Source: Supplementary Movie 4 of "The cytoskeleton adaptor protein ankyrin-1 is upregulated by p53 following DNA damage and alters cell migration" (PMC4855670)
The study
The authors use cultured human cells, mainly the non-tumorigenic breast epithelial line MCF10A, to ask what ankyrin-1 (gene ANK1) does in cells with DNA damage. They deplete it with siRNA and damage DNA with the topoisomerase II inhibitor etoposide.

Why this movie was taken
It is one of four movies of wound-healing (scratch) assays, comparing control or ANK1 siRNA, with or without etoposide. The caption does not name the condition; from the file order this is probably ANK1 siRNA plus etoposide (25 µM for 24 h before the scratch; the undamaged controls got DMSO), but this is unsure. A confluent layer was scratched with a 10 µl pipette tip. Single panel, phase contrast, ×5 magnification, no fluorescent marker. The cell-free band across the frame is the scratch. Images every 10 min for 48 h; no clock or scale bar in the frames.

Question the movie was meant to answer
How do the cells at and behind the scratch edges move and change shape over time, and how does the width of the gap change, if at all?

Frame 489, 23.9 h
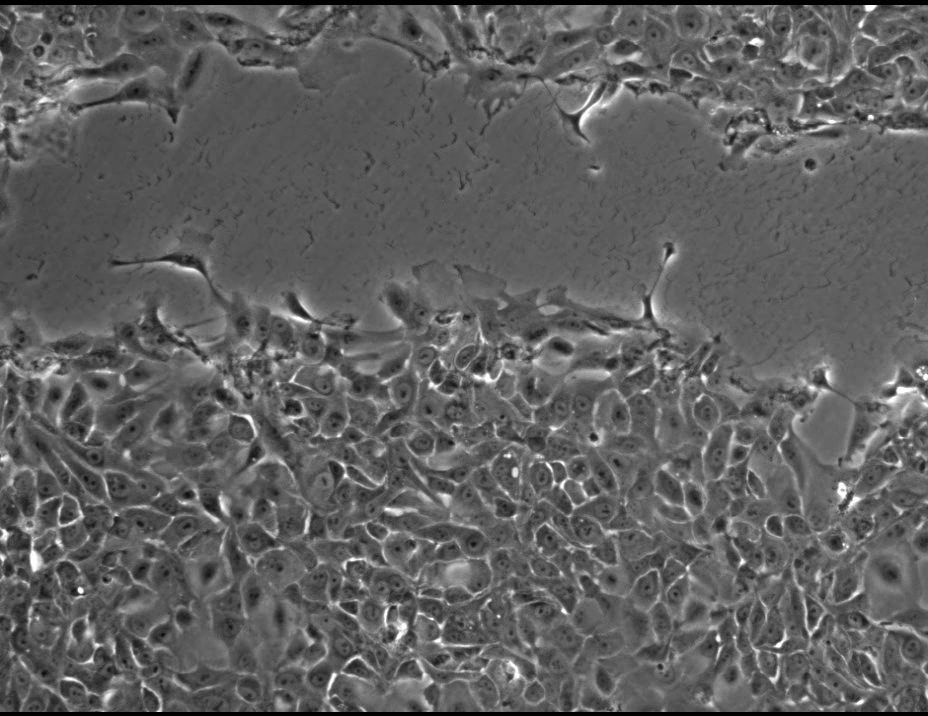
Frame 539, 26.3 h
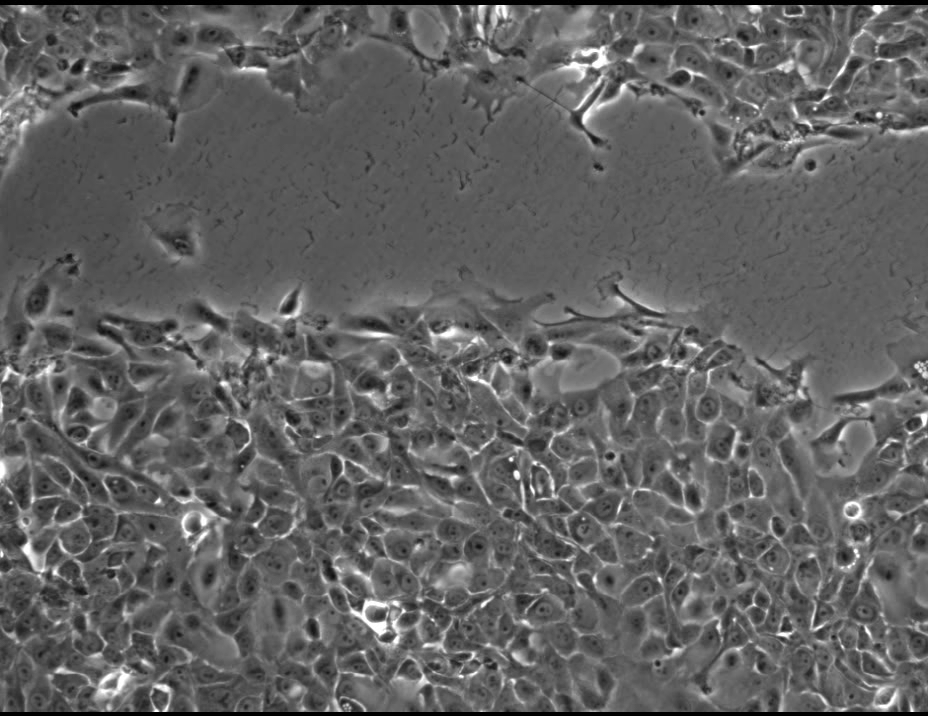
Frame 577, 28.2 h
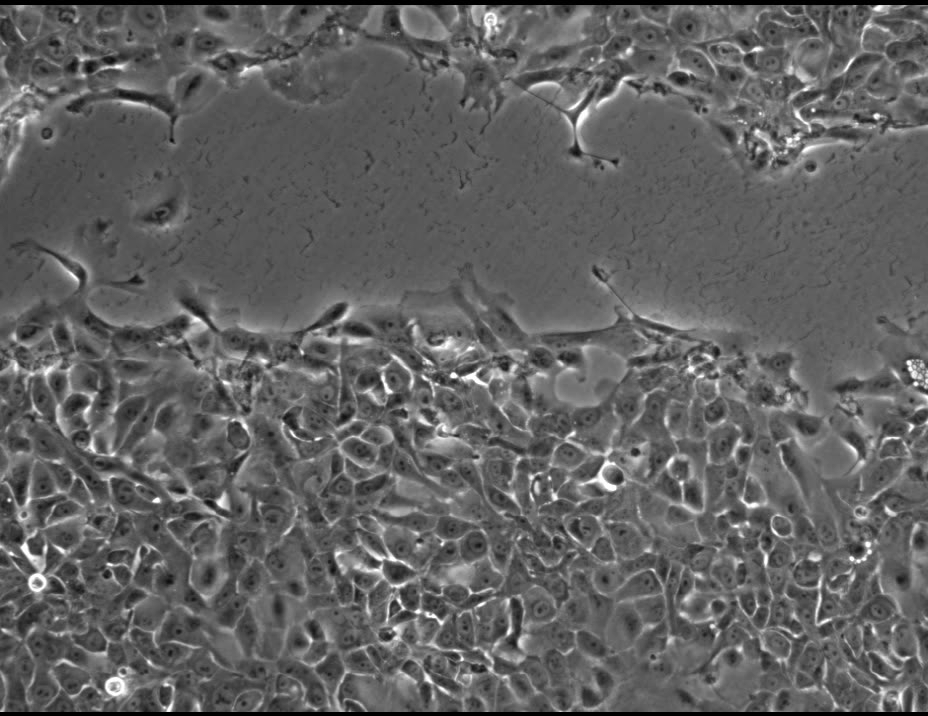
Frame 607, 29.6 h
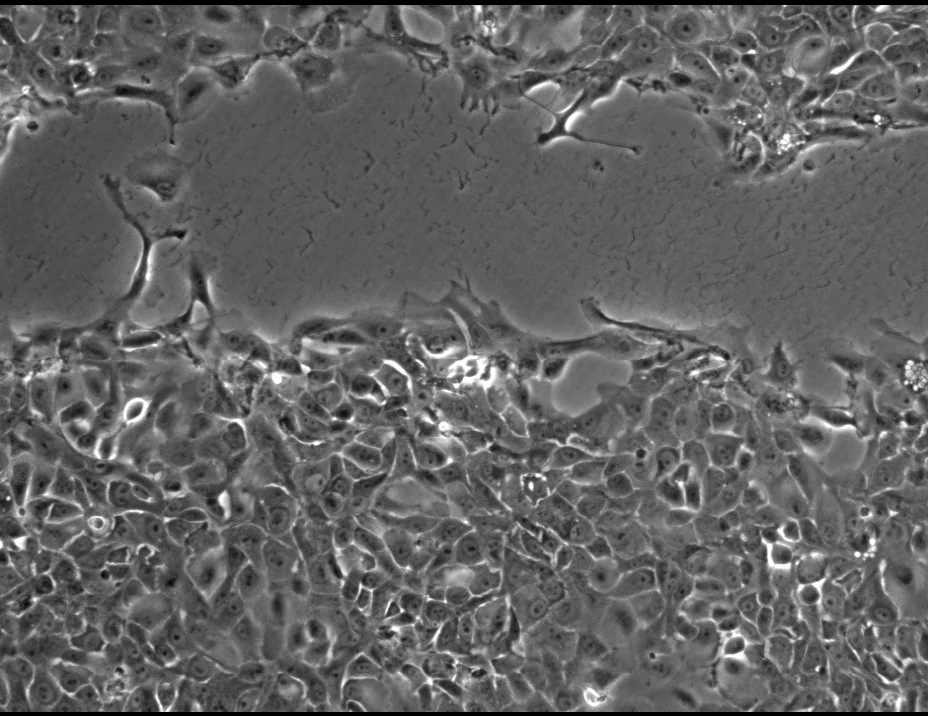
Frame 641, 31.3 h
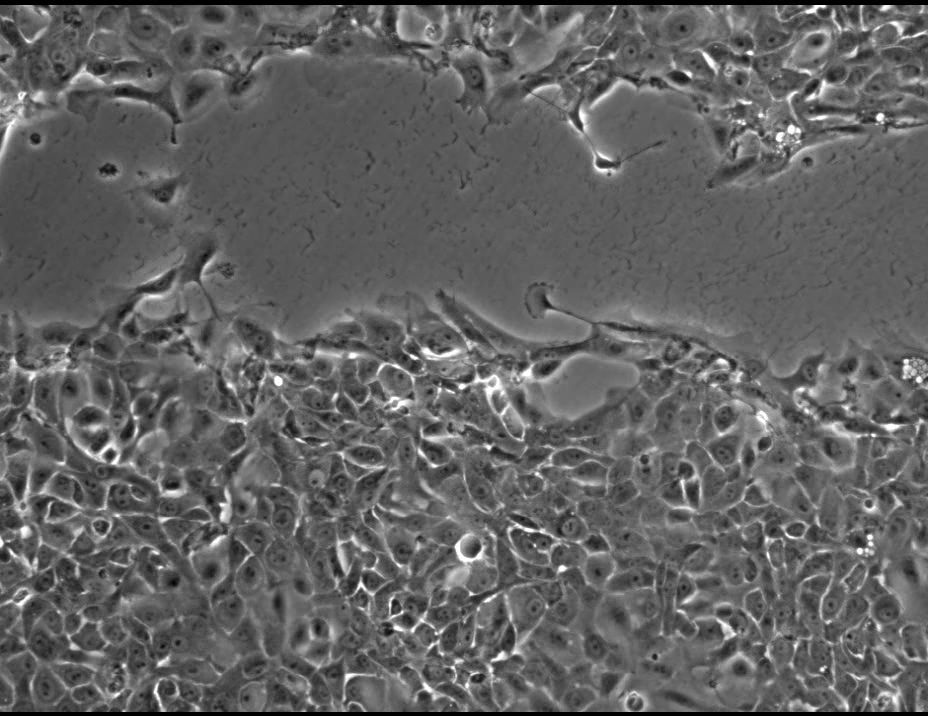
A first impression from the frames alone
An internal hole opens in the sheet and stays open for over 20 h. Seen: two clefts widen into smooth-sided, apparently cell-free holes between about 21 and 25.5 h. One is later covered. The central one is only a few cell widths across, yet it is probed, bridged and split by strands and is still open at 48 h. Established: intact epithelia usually close holes of this size within hours, by crawling or by an actomyosin purse-string. Inference: most of this hole seems to lie behind the original torn rim, so part of its floor may never have been scraped. If so, failure to close it cannot be blamed on tip-damaged substrate. It would point to the cells' own adhesion, cohesion or purse-string assembly, and would weaken the scraped-matrix idea in the summary.

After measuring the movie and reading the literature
One lasting hole opens behind wound edge
In one movie of a scratched breast-cell sheet, probably drug-damaged and lacking ankyrin-1, one of two holes that opened behind the wound edge lay on ground that living cells had covered at the start and stayed open for about 24 hours, although cells repeatedly reached into it; why it stayed open is untested.

What cannot be settled comes first: one field per condition, no actin, junction or force marker, and conditions inferred from file order and agreement with Fig. 5b. Cause is therefore untested.

The hole itself is real. Two holes open behind the lower rim of this probable ankyrin-1 siRNA plus etoposide movie, and one of the two lasts to the end. The central one begins at about 23-24 h as a lens-shaped cleft where neighbours part. It grows from about 500 px2 at 23.9 h to 7,200 at 37.5 h, falls to about 5,400 and ends at 5,900, split by a strand. Its texture is that of open wound, far smoother than the same spot under cells; mean brightness does not tell the two apart. The other hole opens at 21-22 h and is covered by about 31 h.

The first reader's key test comes out in its favour. None of the 12 central-hole outlines overlaps the initial gap, and early frames show nucleated cells there. The test does report overlap where it should: 30% for the second hole, 98-99.8% for a Movie 3 hole. So scraped substrate is not needed to explain this hole. In these three holes floor history did not predict fate: the two on partly or fully scraped floor closed.

The wider inference is not established. Lamellipodia cross the floor and withdraw, so cells can step onto it. The thin, drawn-out upper rim suggests tension, but rounded, dying-looking cells beside the hole leave cell loss as a serious rival, and the later shrinkage argues against a simple pull. Adhesion, cohesion and purse-string faults cannot be separated in phase contrast.

Nor does it point to ankyrin-1. Movie 3, probably etoposide with control siRNA, shows at least three openings in covered sheet. The one traced opened at about 27 h and closed by about 42 h, longer than the second hole here. No hole was seen in sampled frames of the two probable undamaged movies, but they close by about 18-24 h and so have no stalled rim when holes form elsewhere.

The paper's passages, scratch figure and supplement texts examined do not mention the holes. Nearest is work on spontaneous holes in monolayers, some long-lived; keratinocytes close a 100 um adhesive gap in about 3.6 h. What is left as new is only the setting. Counting and timing holes in all replicate fields of the four conditions, with actin and E-cadherin stains, would decide whether drug or ankyrin-1 matters.

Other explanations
1. Scraped substrate prevents closure: about 10% for the central hole. AGAINST: 0% overlap; cells protrude onto the floor. In the 3 holes overlaid on the initial gap, floor history did not predict fate: 98-99.8% scraped closed in about 15 h (Movie 3), 30% scraped closed in about 10 h, 0% scraped stayed open. Three holes only. FOR: late upper rim borders the debris band.
2. Death or loss of rim cells leaves a vacancy: about 30%, may combine with tearing. FOR: bright rounded cells and debris beside the hole. AGAINST: at onset no cell is seen to detach from the opening itself; deaths were not counted.
3. Ankyrin-1-specific longer persistence: about 15%. FOR: the one 24 h hole is in the probable ANK1-siRNA movie. AGAINST: holes also open in the probable control-siRNA + etoposide movie; the second hole of the main movie closed faster (10 h) than the traced Movie 3 hole (15 h); one movie per condition.
4. Thin covering cell, dome or optical effect: about 5%. AGAINST: texture like open wound and lamellipodial edges visible on the floor. FOR: mean brightness equals that of cell-covered sheet, and core texture in traced outlines (4.3-8.3) exceeds the open gap (3.2-5.1), which I ascribe to halo and lamellipodia. No membrane label.

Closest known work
NEAREST: PMC13469578 (opened in passages): simulated spontaneous holes in cell monolayers, citing MDCK experiments with holes on soft but not stiffer substrates; monolayers can rupture without external stress; holes may heal or be long-lived (threshold about 7 h). Same: a spontaneous, dynamic, persistent hole. Differs: no scratch, no DNA damage; stiff substrates stay confluent.
PMC4309897 (opened in passages): HaCaT cells close a 100 um adhesive gap in 3.6 +/- 1.2 h; non-adhesive gaps of 150 um often fail. Differs: here cells touch the floor, yet no closure in about 24 h; other cell type.
PMC3167843 (opened in passages): sheets are under tension and retract when contacts are cut. Differs: enzymatic denudation, no DNA damage.
PMC10008632 (abstract only): contraction opens a hole in a smooth-muscle sheet.
PMC5569970 (abstract only): GRAF1 depletion in MCF10A impairs the monolayer.
Left as new: only the setting, one long-lived hole behind a scratch rim in a probably etoposide-treated MCF10A sheet.

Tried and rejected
Floor texture as a test of scraped against unscraped ground: core high-pass sd (4.3-8.3) exceeded the gap (3.2-5.1) because of halo and lamellipodia; dropped for the frame-1 overlay. Mean brightness as a test of a cell-free floor: hole and cell-covered sheet are the same; dropped, texture kept. Automatic detector across movies: finds the central hole, gives false hits on flat cells and margins, and excludes Movie 3 holes inside the initial gap; it returned none in Movies 1 and 2, but given that miss this is weak evidence, and absence there rests on sampled frames. A Movie 3 opening at frames 281-451 was first called a tear; a check shows it is a wound bay enclosed by advancing cells, so it is not counted. A late bright hole near x=900, y=560 holds refractile debris; not counted. Searches for holes after DNA damage or junction loss gave no direct match.

